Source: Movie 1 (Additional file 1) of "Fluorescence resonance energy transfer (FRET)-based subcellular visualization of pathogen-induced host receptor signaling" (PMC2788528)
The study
The authors use live confocal microscopy and FRET to examine protein-protein interactions in human cells infected with Neisseria gonorrhoeae. They focus on CEACAM3, a cell-surface receptor that binds the bacterial Opa proteins, and on the SH2 domain of the Src family tyrosine kinase Hck.

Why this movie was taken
It is the live-imaging experiment with the full-length (wild-type) receptor; a companion movie uses a receptor lacking its cytoplasmic domain. Living 293T cells express CEACAM3 WT-EGFP and mKate-Hck-SH2 (a far-red fluorescent protein fused to the SH2 domain only), and AlexaFluor647-labelled Opa-expressing gonococci were added. Four panels, colours inferred from the labels used: top left, CEACAM3 (green); top right, bacteria (cyan); bottom left, Hck-SH2 (red); bottom right, merge. Confocal imaging, 63x oil objective, one image per minute for 2 h (121 frames). Scale bar 10 µm; no clock is visible in the frames checked.

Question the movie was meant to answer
Where are CEACAM3, the Hck SH2 domain and the bacteria relative to one another during infection, and does this change over time?

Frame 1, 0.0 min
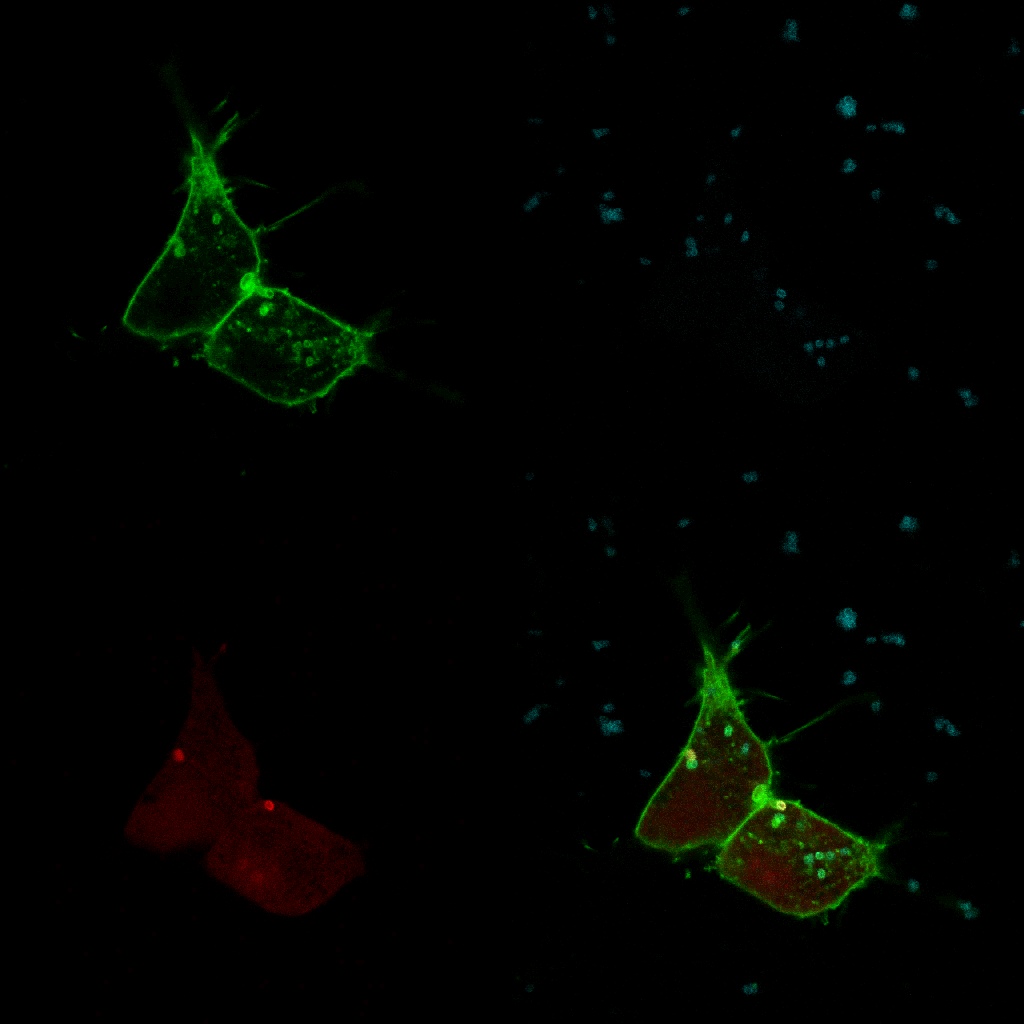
CEACAM3 is known as a human neutrophil receptor that binds gonococcal Opa proteins and drives rapid, opsonin-independent uptake. When bacteria cluster it, Src family kinases such as Hck phosphorylate tyrosines in its ITAM-like cytoplasmic tail, creating docking sites for SH2 domains. Here 293T cells, which are not phagocytes, carry the receptor, and the Hck SH2 domain without its kinase portion acts as a probe for those sites. The movie asks where and for how long the probe joins receptor and bacteria.

Infection is already under way. CEACAM3 lines the plasma membrane and filopodia of two touching cells, marks many internal puncta, and forms rings around several bacteria within the cell outlines, consistent with enclosure in receptor-bearing membrane, although one optical section cannot prove they are sealed inside. Most Hck-SH2 is diffuse, but it concentrates at two peripheral bacteria, one on the upper cell's outer edge and one on the lower cell near the junction, with a fainter spot on a filopodium. The deeper ringed bacteria, and one directly beside the upper cell's bright site, show no such enrichment. CEACAM3 accumulation alone therefore does not predict SH2 recruitment; probably the positive sites are newer contacts with phosphorylated receptor, and the others have lost that signal or never gained it.

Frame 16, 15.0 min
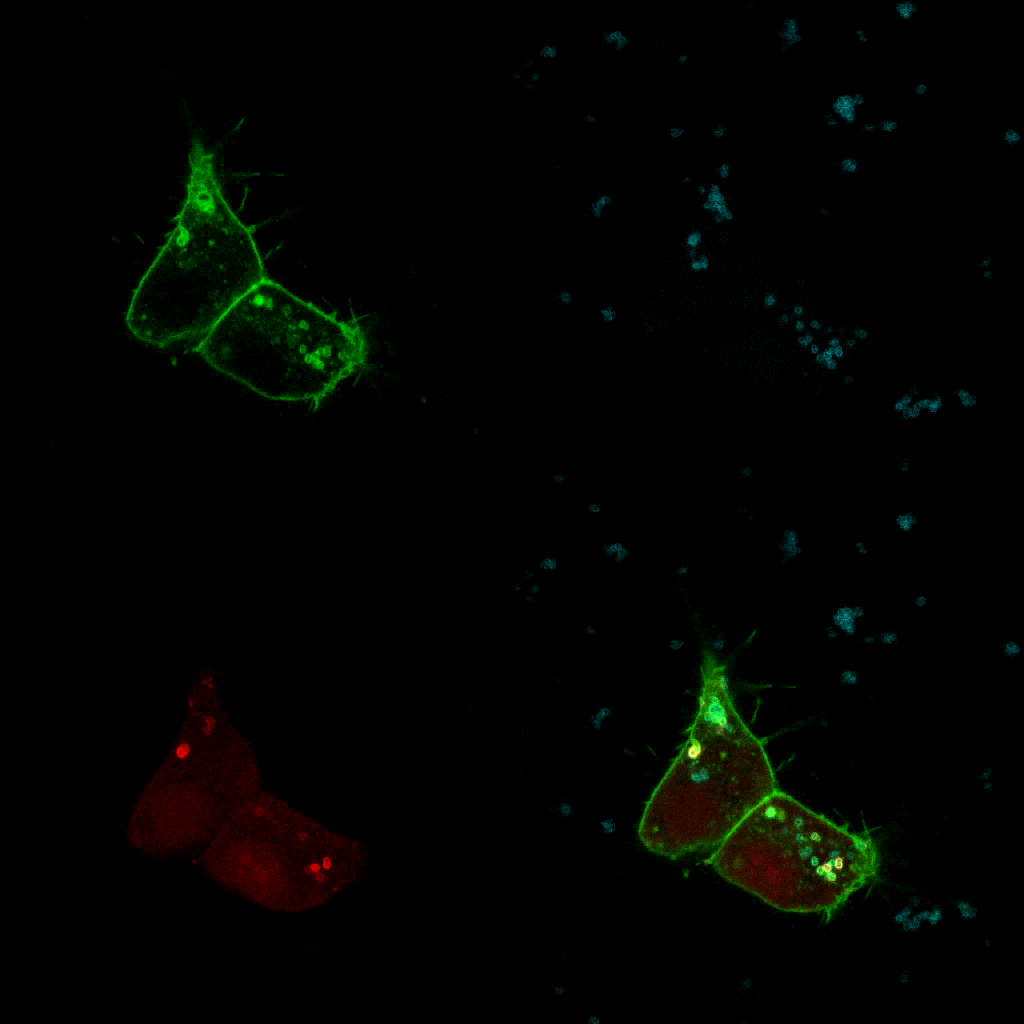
The cells are taking up new bacteria at their narrow ends, and SH2 docking comes and goes there while the receptor stays, which supports the earlier guess that SH2-positive sites are the newer contacts. A cluster of gonococci touches the lower cell's free tip at 1-2 min, with CEACAM3 around the first of them and only weak Hck-SH2. Two are brightly positive by 3 min, so docking lags contact by only a minute or two; by 5 min several carry bright SH2 rings, and they then lie deeper in the cell outline. By 15 min only about two are strongly positive, among many CEACAM3-ringed neighbours. The upper cell's tip follows later, with SH2 appearing at 8 min, peaking near 12 and fading by 15.

The site near the junction loses SH2 between about 8 and 15 min but keeps bright CEACAM3, so loss of receptor or focus drift is an unlikely explanation. In fixed 293 cells another SH2 probe, from Nck, likewise marked CEACAM3-bound bacteria at the periphery but not near the nucleus (PMC3308951). Probably phosphatases remove the tail phosphotyrosines, or kinase activity falls, after engulfment. The upper cell's edge site is an exception: it dims at 2 min, then stays bright, perhaps through a fresh contact or prolonged signalling.

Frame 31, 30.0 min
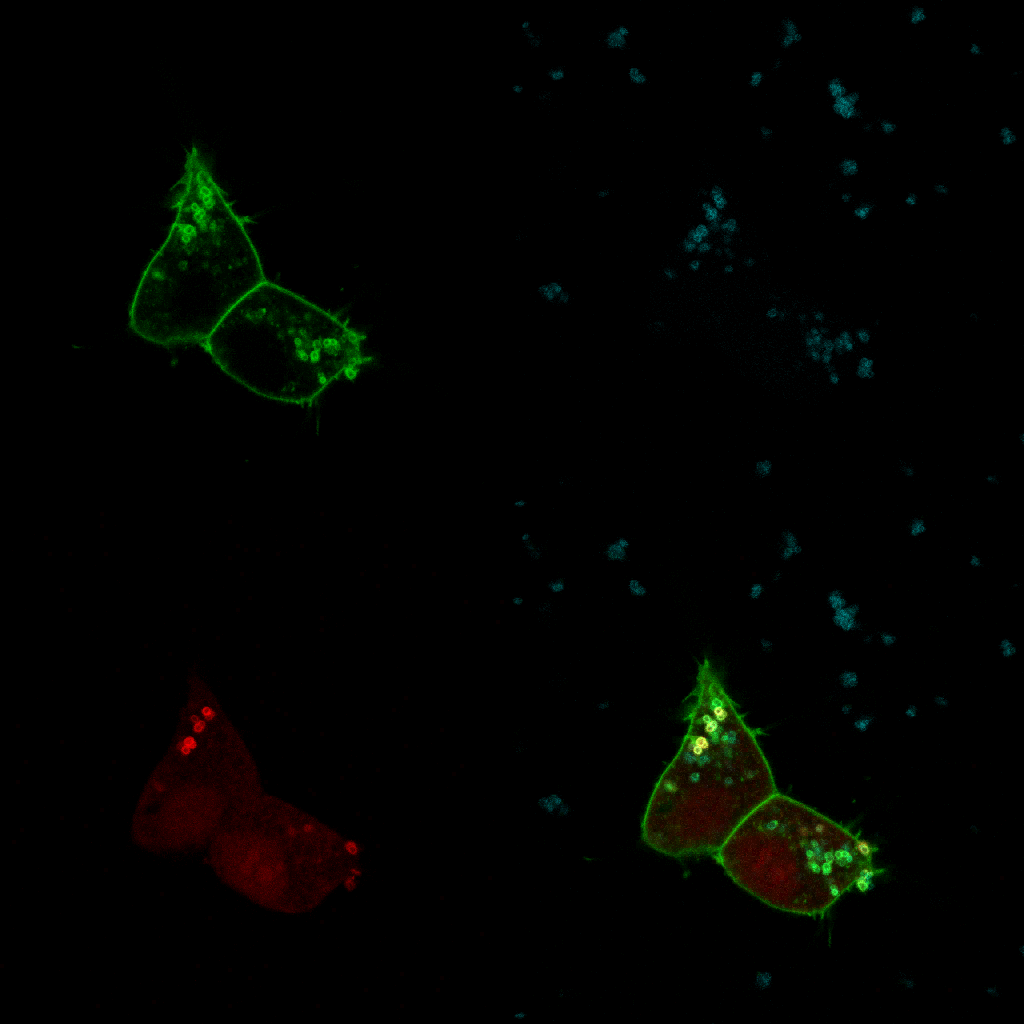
A second wave of uptake repeats the sequence of receptor first, SH2 docking next, then loss. The chain of gonococci lying free beyond the lower cell's tip at 15 min touches the tip at 18-19 min. By 20 min CEACAM3 surrounds the first of them with weak to moderate Hck-SH2, and by 21-22 min several are strongly positive; by 28 min the probe has largely gone there while CEACAM3 rings persist, and new SH2 spots mark the tip at 30 min. The lag of one to two minutes suggests clustering precedes detectable tail phosphorylation.

In the upper cell, bacteria at the tip gain SH2 from 22 to 25 min, and bright rings lie deeper by 30 min, so docking can probably outlast engulfment by minutes. The lower cell shows the same: between tip and nucleus, well away from the membrane, one or two rings are strongly positive through most of 15-27 min. Loss can also be quick: one ring on the upper cell's side is bright at 25 min and nearly SH2-negative by 27. The older edge site dims at 19-20 min but brightens again at 21 and has new bright neighbours by 23, so it is probably refreshed by arrivals rather than switched off. Each site keeps its own timing, and fresh captures help sustain the total.

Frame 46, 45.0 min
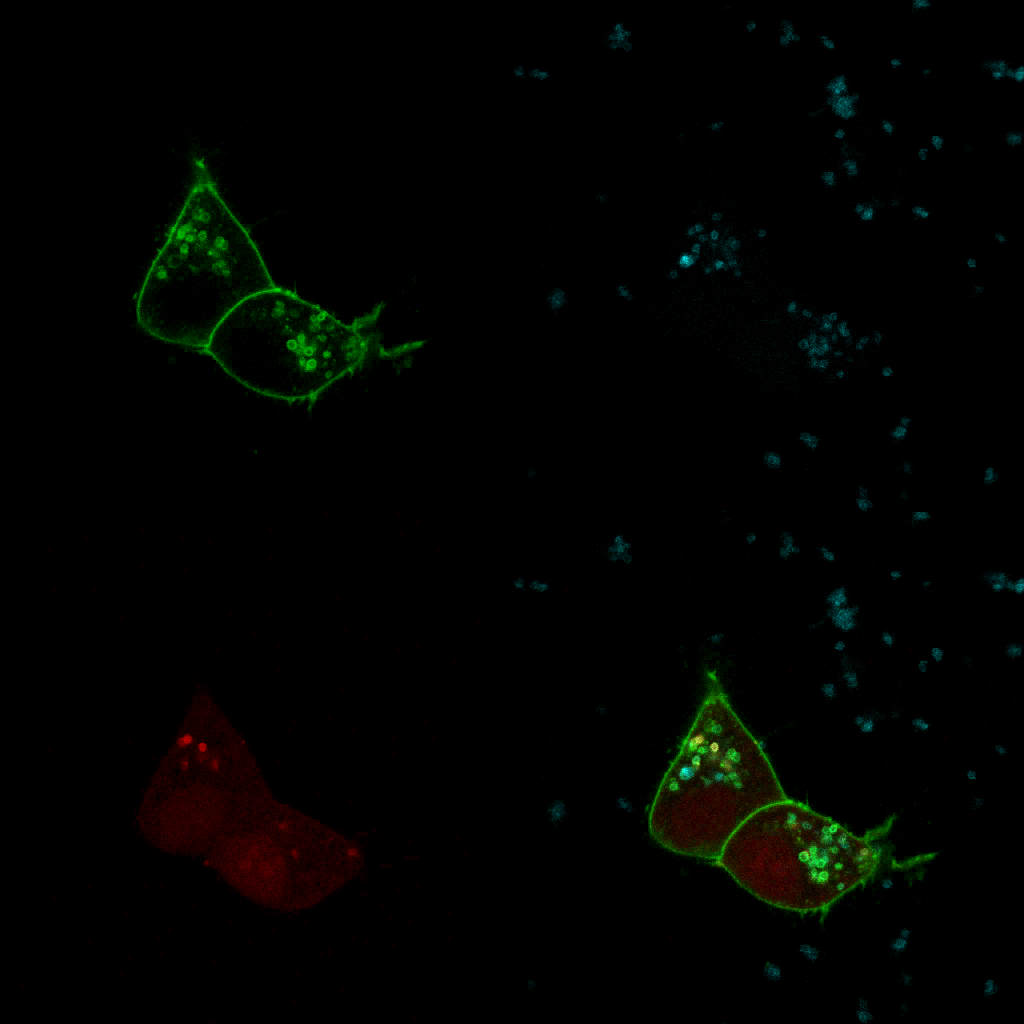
Signalling is winding down in both cells: receptor-coated bacteria accumulate between tip and nucleus while SH2 docking falls. The lower cell's tip cluster is strongly Hck-SH2-positive at 32 min. By 36-37 min one bright ring is left there; what appears to be this ring moves inward, stays bright to 42 min and fades by 44. The upper cell drops from several bright rings at 38-40 min to two small bright spots and a few weak ones by 45. The diffuse probe falls only about a tenth over these 45 min, so bleaching or depletion is an unlikely cause.

What appears to be the same ring just inside the upper cell's side stays SH2-positive from 32 to 41 min, then keeps CEACAM3 but loses the probe by 43. Docking can therefore probably outlast engulfment by several minutes before the tail is dephosphorylated. The upper cell's base, beside the nucleus, also signals briefly at 31-34 min, so capture is not confined to tips and sides.

Two signals do not fit the pattern. From about 34 min a bright bacterial clump lies within the upper cell's outline without a CEACAM3 ring or SH2, so it is probably above or below the cell. At 41-42 min a small SH2 spot appears where the cells' outer edges meet, with no clear bacterium.

Free gonococci remain plentiful, so fewer fresh contacts, rather than lack of bacteria, probably explain the decline. The lower cell's tip still extends long CEACAM3-rich protrusions at 45 min, with little SH2 on them.

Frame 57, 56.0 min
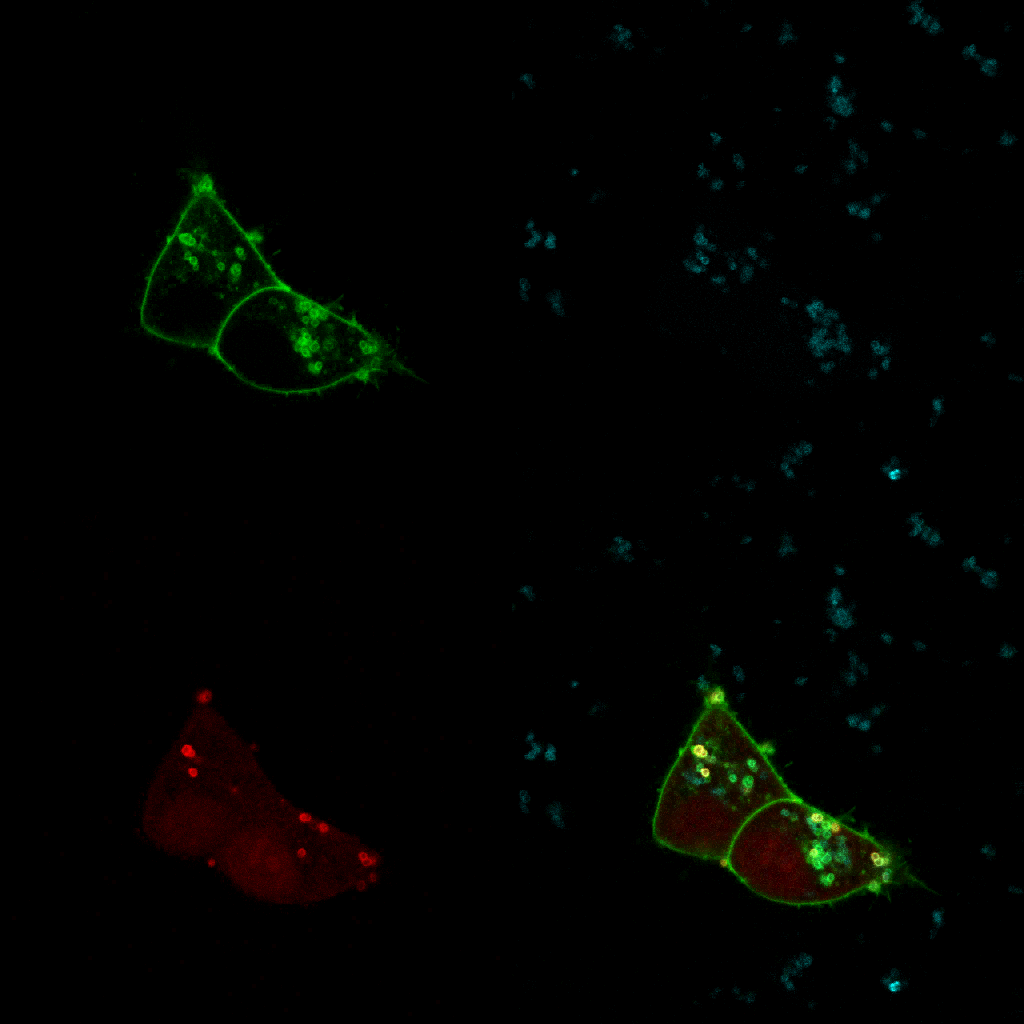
Signalling restarts as new gonococci reach both cells, so the decline at 45 min was a lull rather than the end of the response. Few sites carry Hck-SH2 until about 50 min. A receptor-coated bacterium sits on the lower cell's outer side at 51 min; the probe appears there at 52, and about three rings along that side are bright by 54. Bacteria meet this cell's tip at 54 min with little SH2, and two are strongly positive at 55. The upper cell's tip lights up at 56, one minute after receptor gathers there. The lag from visible contact to docking is therefore about one frame, and sides as well as tips can signal. This fits the idea that fresh contacts, not exhausted kinase or probe, limit the total.

The upper cell keeps a bright ring in much the same internal position from 45 to 56 min. If it is one bacterium, its docking lasts at least 11 minutes, so the tail is probably dephosphorylated at a different rate at each site. A ring already packed beside the lower cell's nucleus does something different: it brightens with SH2 from 53 to 56 min while its CEACAM3 changes much less. Unless a second bacterium overlaps it from another plane, an old compartment has regained docking. Many other lower-cell rings still have CEACAM3 without the probe.

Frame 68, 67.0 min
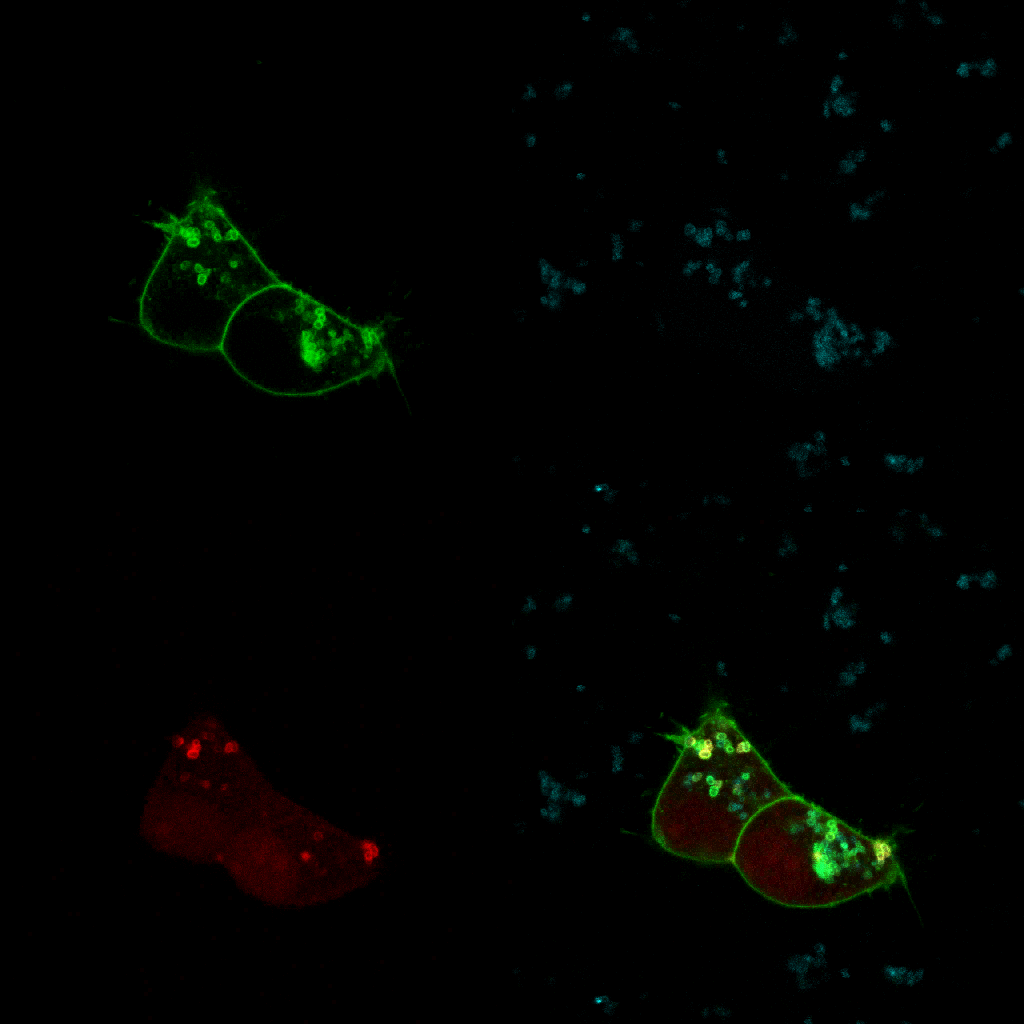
Each capture site keeps its own signalling clock, and receptor-coated bacteria keep collecting beside the nucleus. At the lower cell's tip, the rings bright at 56 min largely lose Hck-SH2 by 58 while CEACAM3 remains. The tip then signals only weakly until more gonococci meet it at 64-65 min, still with little probe; docking is visible at 66 and strong at 67. The upper cell's tip runs a whole cycle: its bacterium is SH2-positive at 56 min, inside the outline by 59, and by 62 keeps CEACAM3 with little probe.

Other upper-cell sites last longer. A CEACAM3-rich bulge on the junction-facing side has little SH2 at 56 min but is positive at 57, and what appears to be the same ring, now just inside, still is at 67. A deeper ring stays bright from 52 to 65 min, then dims by 67 along with some of its receptor signal, so a focus change may contribute. A CEACAM3 ring travelling right beside it carries almost no probe, so the difference is set at each compartment, probably by local kinase-phosphatase balance.

In the lower cell, separate rings give way to a dense, CEACAM3-rich mass beside the nucleus, mostly without SH2. The ring there that brightened after 53 min stays strongly positive to 67, so a deep position does not by itself end docking. Probably the compartments are being transported inward and packed together, perhaps with some fusion; one optical section cannot distinguish these.

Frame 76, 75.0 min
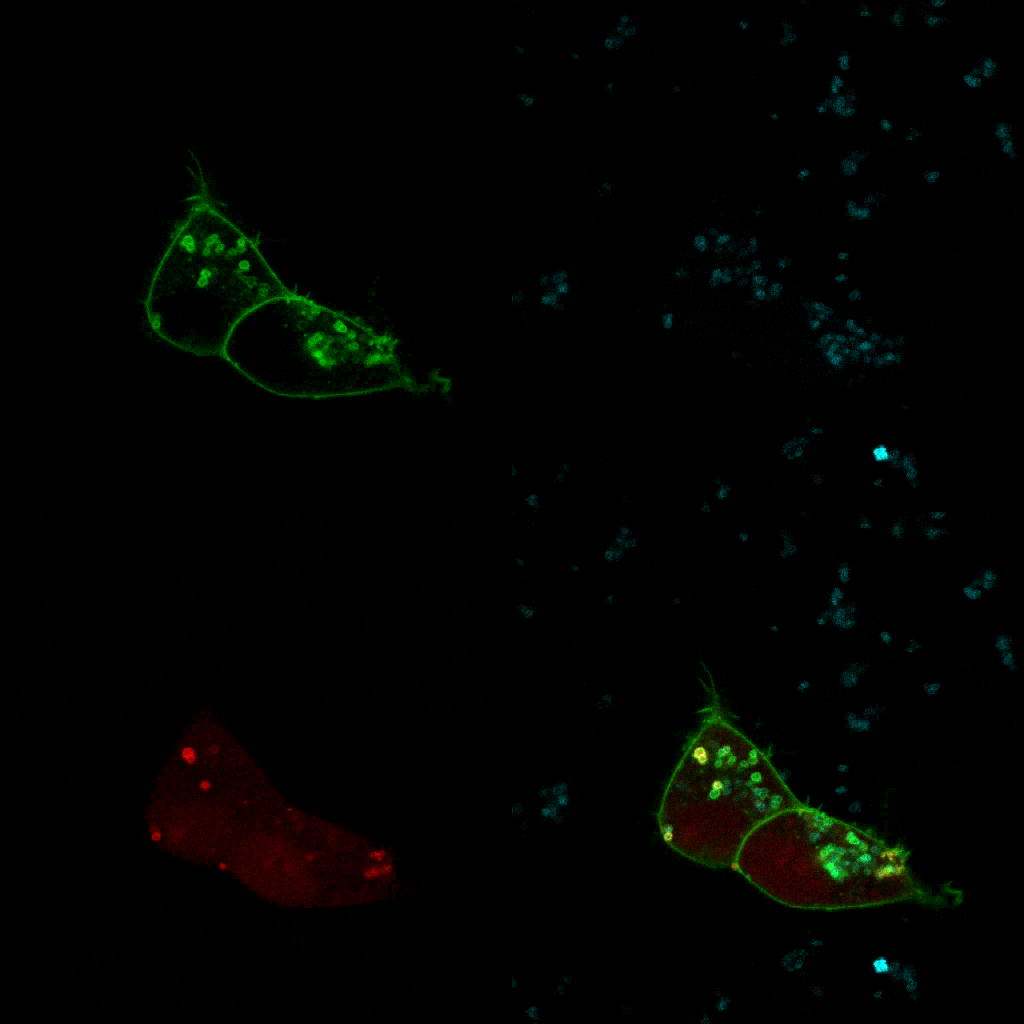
Both cells keep signalling, and the membrane beside the upper cell's nucleus responds again, as it did briefly at 31-34 min. At this base, Hck-SH2 appears by 69-70 min and persists; by 75 min it coincides with a bacterium and CEACAM3. Receptor and kinase activity are therefore available away from the tips, which probably dominate because their protrusions meet more bacteria.

The lower cell's tip stays SH2-positive from 67 to 75 min, longer than in its last burst, though the signal becomes patchier. New arrivals could be sustaining it. In the upper cell, a ring on the junction-facing side is bright to 73 min but has largely lost the probe by 74-75, while the site on the opposite side remains positive. The deeper ring that had dimmed at 67 min is bright again from 71 to 75, so it had not switched off; either focus or repeated phosphorylation explains the dip. In the lower cell, the positive ring beside the nucleus fades over 72-75 min while its CEACAM3 remains, after about 20 minutes of docking. This again argues for site-by-site dephosphorylation.

The dense mass beside the lower cell's nucleus now resolves into separate CEACAM3 rings, which weakens my fusion suggestion and favours close packing. Long CEACAM3-rich protrusions extend from both tips with little SH2, so receptor density alone still does not recruit the probe.

